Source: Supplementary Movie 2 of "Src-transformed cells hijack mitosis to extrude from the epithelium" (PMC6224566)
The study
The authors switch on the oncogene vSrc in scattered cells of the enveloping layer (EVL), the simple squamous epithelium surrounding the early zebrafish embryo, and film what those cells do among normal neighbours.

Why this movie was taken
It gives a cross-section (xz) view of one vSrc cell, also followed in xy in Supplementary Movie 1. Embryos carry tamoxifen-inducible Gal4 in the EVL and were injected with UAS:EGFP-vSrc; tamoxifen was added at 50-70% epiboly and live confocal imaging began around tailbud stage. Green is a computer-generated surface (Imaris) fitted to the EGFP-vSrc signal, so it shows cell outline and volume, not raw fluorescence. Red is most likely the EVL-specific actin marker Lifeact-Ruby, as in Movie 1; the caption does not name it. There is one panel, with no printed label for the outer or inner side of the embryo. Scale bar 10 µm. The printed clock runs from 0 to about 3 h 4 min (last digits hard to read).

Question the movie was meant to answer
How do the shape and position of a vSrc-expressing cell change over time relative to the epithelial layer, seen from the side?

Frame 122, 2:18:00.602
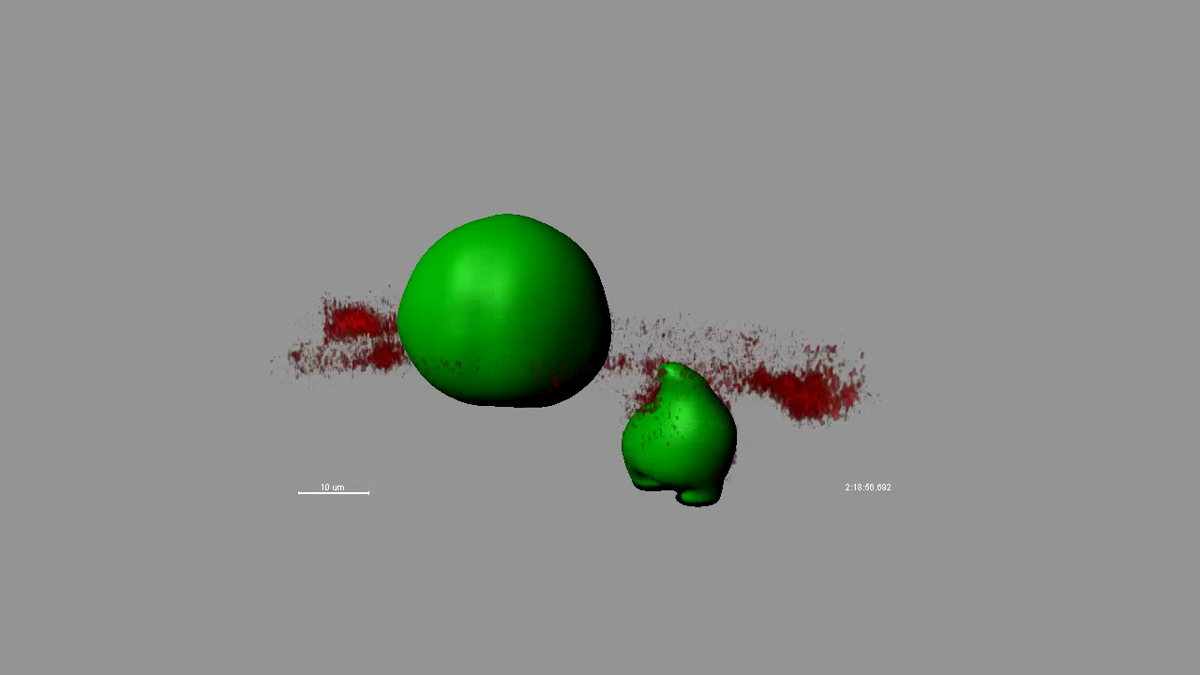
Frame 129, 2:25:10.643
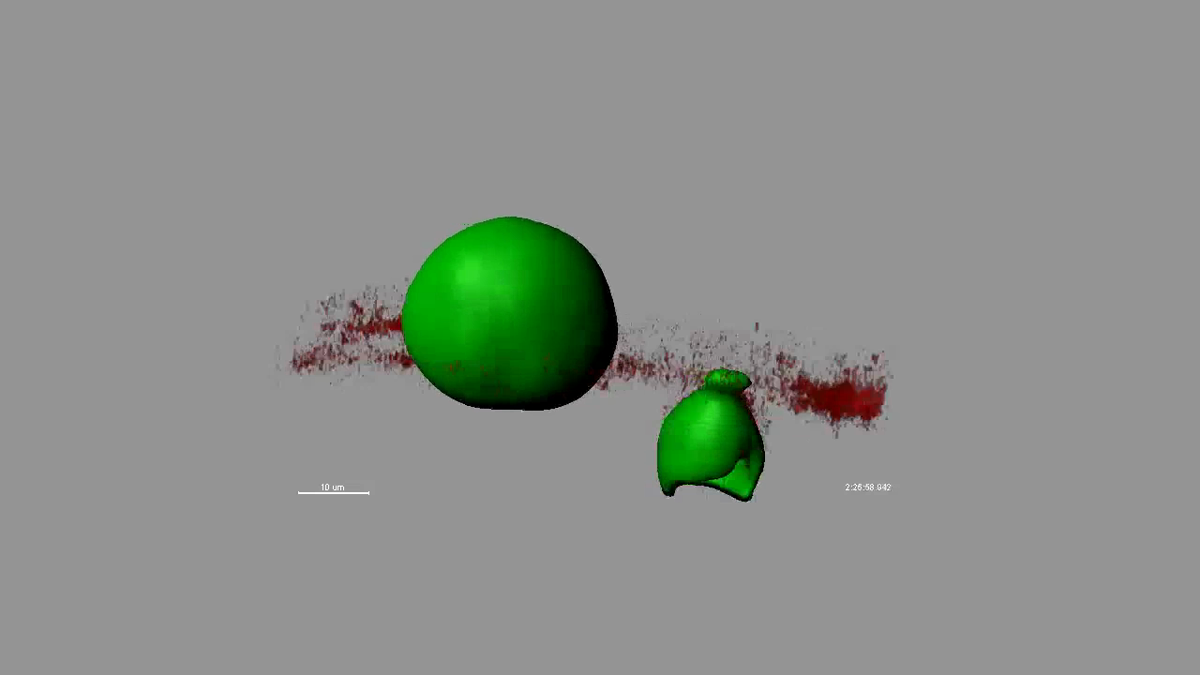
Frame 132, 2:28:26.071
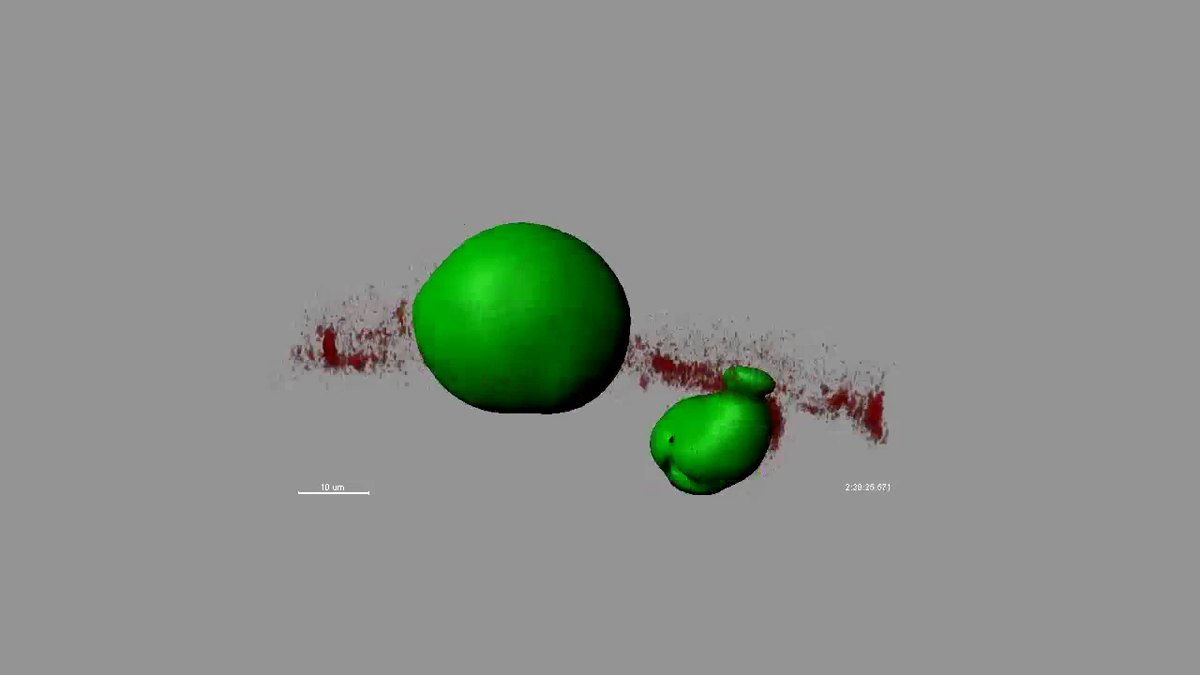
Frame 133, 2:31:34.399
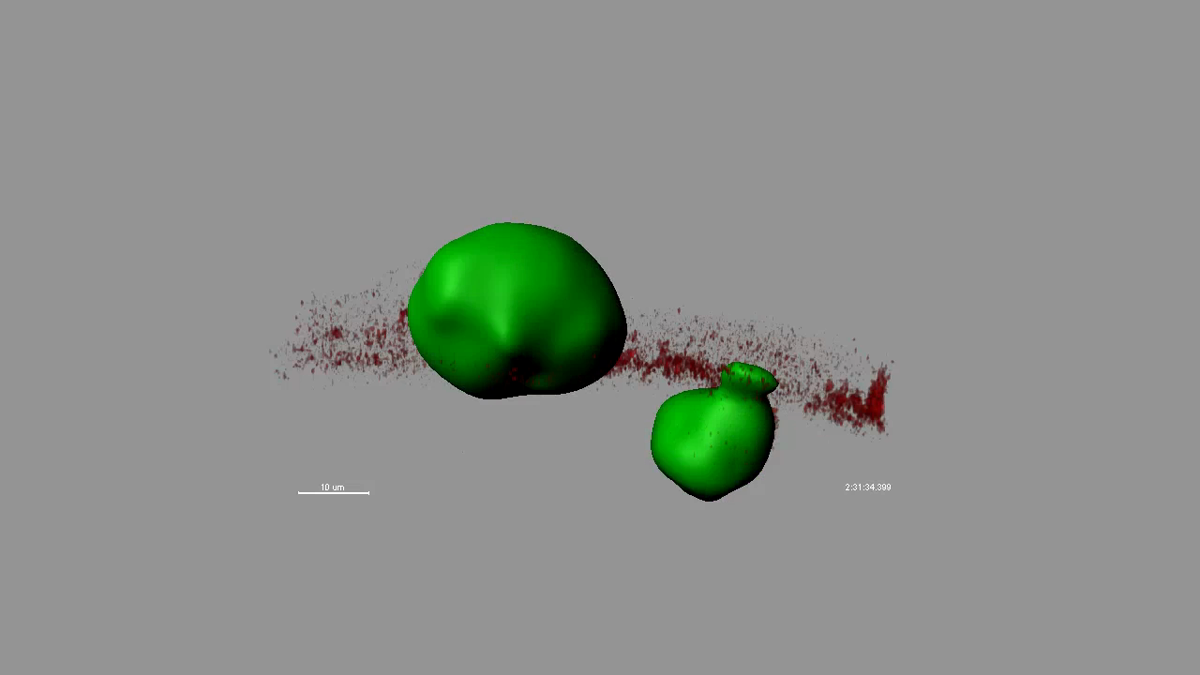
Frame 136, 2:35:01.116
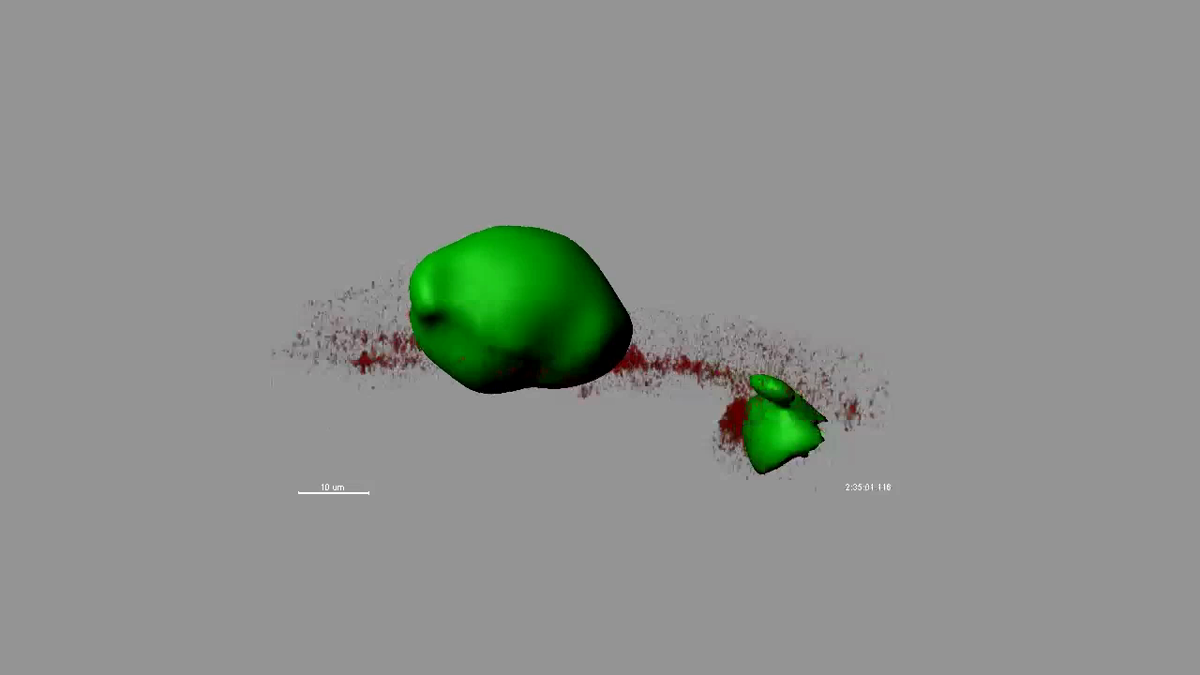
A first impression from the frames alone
The outer body loses its smooth, pressurised form within one frame interval. Seen: it is a smooth near-sphere at 132. At 133 its base is drawn up, furrows converge on a pit, and the crest stays level. Earlier notes record a simultaneous drop of actin signal inside it in the surface view. Inference: such an abrupt loss of roundness fits membrane rupture or lytic death better than gradual apoptosis, which would usually show blebbing and fragmentation. If so, the large apical piece dies about 20 minutes after the cut while the small basal piece remains active, the reverse of what one would expect if the big body holds the nucleus.

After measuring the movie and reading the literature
Expelled cancer-like cell seems to burst minutes later
About 19 minutes after a vSrc cell of the fish embryo's skin is cut in two, the large outer piece loses its roundness and most of its red actin marker within a minute or two, as if its membrane had burst; 4 of 8 such outer pieces seen in four movies lost their contents this suddenly, while the inner piece of this cell kept its own.

Not tested, and not testable here: no impermeant dye or caspase reporter was filmed, so membrane rupture is inferred and its cause is open.

A vSrc cell in the fish embryo's outer epithelium is pinched into a large outer body and a small inner one. About 19 minutes after the fitted surface splits (frames 115-116), the outer body changes abruptly. Its side profile, steady for over ten minutes, drops about 11% in two frames; the base rises about 2 um, the crest holds, and it never becomes round again. The interval is an ordinary 69 s.

Because the green object is a computed surface, the test is Movie 1, which shows the same cell unsegmented. The smooth outline turns ragged at the same frame and red falls from 79 to 38 and then 24, while EGFP-vSrc falls only about 10%. Three other outer bodies show no step then. One of them makes the same transition at 159-160, losing cytoplasmic red and EGFP in one frame; the other two stay intact to the end.

Movie 8 carries another reporter. One extruded cell's CyclinB1-GFP drops from 58.5 to 11.3 in one frame while its neighbour stays at 51-50, and its radius grows from about 92 to 108 to 113 px; the neighbour follows at 72-74. Protein destruction could explain the fading but not the enlargement. These cells enlarge rather than crumple, so only the content loss is common. Sampled frames of Movies 4 and 5 show one intact outer body each, soon after splitting. The count is 4 of 8 vSrc outer bodies. In Movie 10, made without vSrc but with the apoptosis inhibitor XIAP, the one apical piece also loses its contents.

The observation is confirmed. Rupture is well supported; 'lytic rather than apoptotic' is not settled, since rupture may end an unseen death programme, and light or osmotic damage is not excluded. Swelling beforehand is clear in one cell only. The inner piece of this cell stays active to the end (n = 1).

The paper already says larger apical parts died, 'presumably via anoikis', citing this movie, and that the nucleus goes with that part. So the death, and that the nucleated piece dies, are not new. Figures 1, 4, 9 and S2 show before-and-after stills without comment on mode. What remains is the mode: sudden content loss, its timing and its repetition. Caspase-3 negativity is compatible with lysis but does not prove it. The nearest other paper opened, on KRas cells, reports fragmentation and caspase-3 in inner cells. Searches found no closer match.

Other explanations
1. Lysis at the end of apoptosis or anoikis (about 35% as the route to rupture). FOR: the authors presume anoikis. AGAINST: no fragmentation of cell 1's outer body beforehand; vSrc cells reported cleaved-caspase-3 negative before and after extrusion, but Fig. S2B is a low-magnification still with some green puncta, in which I cannot tell whether ruptured bodies were sampled.
2. Osmotic or light-induced necrosis (about 35% as trigger). FOR: sudden enlargement in Movie 8; repeated laser exposure. AGAINST: neighbours and other bright outer bodies unaffected. Not excluded.
3. Surface-fitting or display artefact (under 5%). AGAINST: unsegmented Movie 1 steps at the same frame, and a second cell repeats it.
4. Actin disassembly or contraction without membrane loss (about 10%). FOR: the label binds actin; Lifeact is not a pure cytosolic dye. AGAINST: the cytoplasmic pool falls to background and the second cell loses cytoplasmic EGFP.
5. Movie 8 only: CyclinB1 destruction at mitotic exit (about 10%). AGAINST: GFP loss coincides with enlargement, within one to two frames, and no division is seen.

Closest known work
Nearest opened paper: PMC6224566 (source; passages and figures read). Same cell and same death, attributed to presumed anoikis. Left as new: only the mode (one-to-two-frame content loss, timing about 19 min after the split in one cell, recurrence in 4 of 8 vSrc outer bodies).
PMC8664939 (opened, passages read): KRasV12 zebrafish cells pinch off the apical membrane during basal extrusion; internalised cells that die show fragmentation, engulfment or active caspase-3. Same severing theme; there the inner nucleated cell is followed, and no abrupt lysis was found in the passages read.
PMC4337653 (abstract only): extruded cells later die. PMC9754625 (abstract only): NINJ1 executes membrane rupture in pyroptosis, necrosis and post-apoptosis lysis. PMC11471799 (abstract only): apical extrusion versus apoptosis in zebrafish epidermis.
Five searches found no paper on abrupt rupture of vSrc-extruded bodies; coverage is titles and abstracts of open papers only.

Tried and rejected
Missing-frame explanation: rejected, the step is 68.9 s. Segmentation artefact: rejected by unsegmented Movie 1. Global red or focus drop: rejected, other bodies and the field median do not fall.
Failed measurements: a threshold-watershed mask caught the grey margin; a first circle fit collapsed after frame 52; the first clock montage missed the clock. A check replaces them with hand-placed centres; its fit for the first Movie 8 cell is good after rupture (residual 1-2 px) but 1-7 px before, and for the second cell the circle fit is unreliable while the cells touch, so only its median edge is used.
General swelling before rupture: not supported as a rule.
'Outer bodies always rupture': rejected, 4 of 8 had not by the end of filming.
'The outer piece is always the larger': in Movie 10 the apical piece is the smaller.

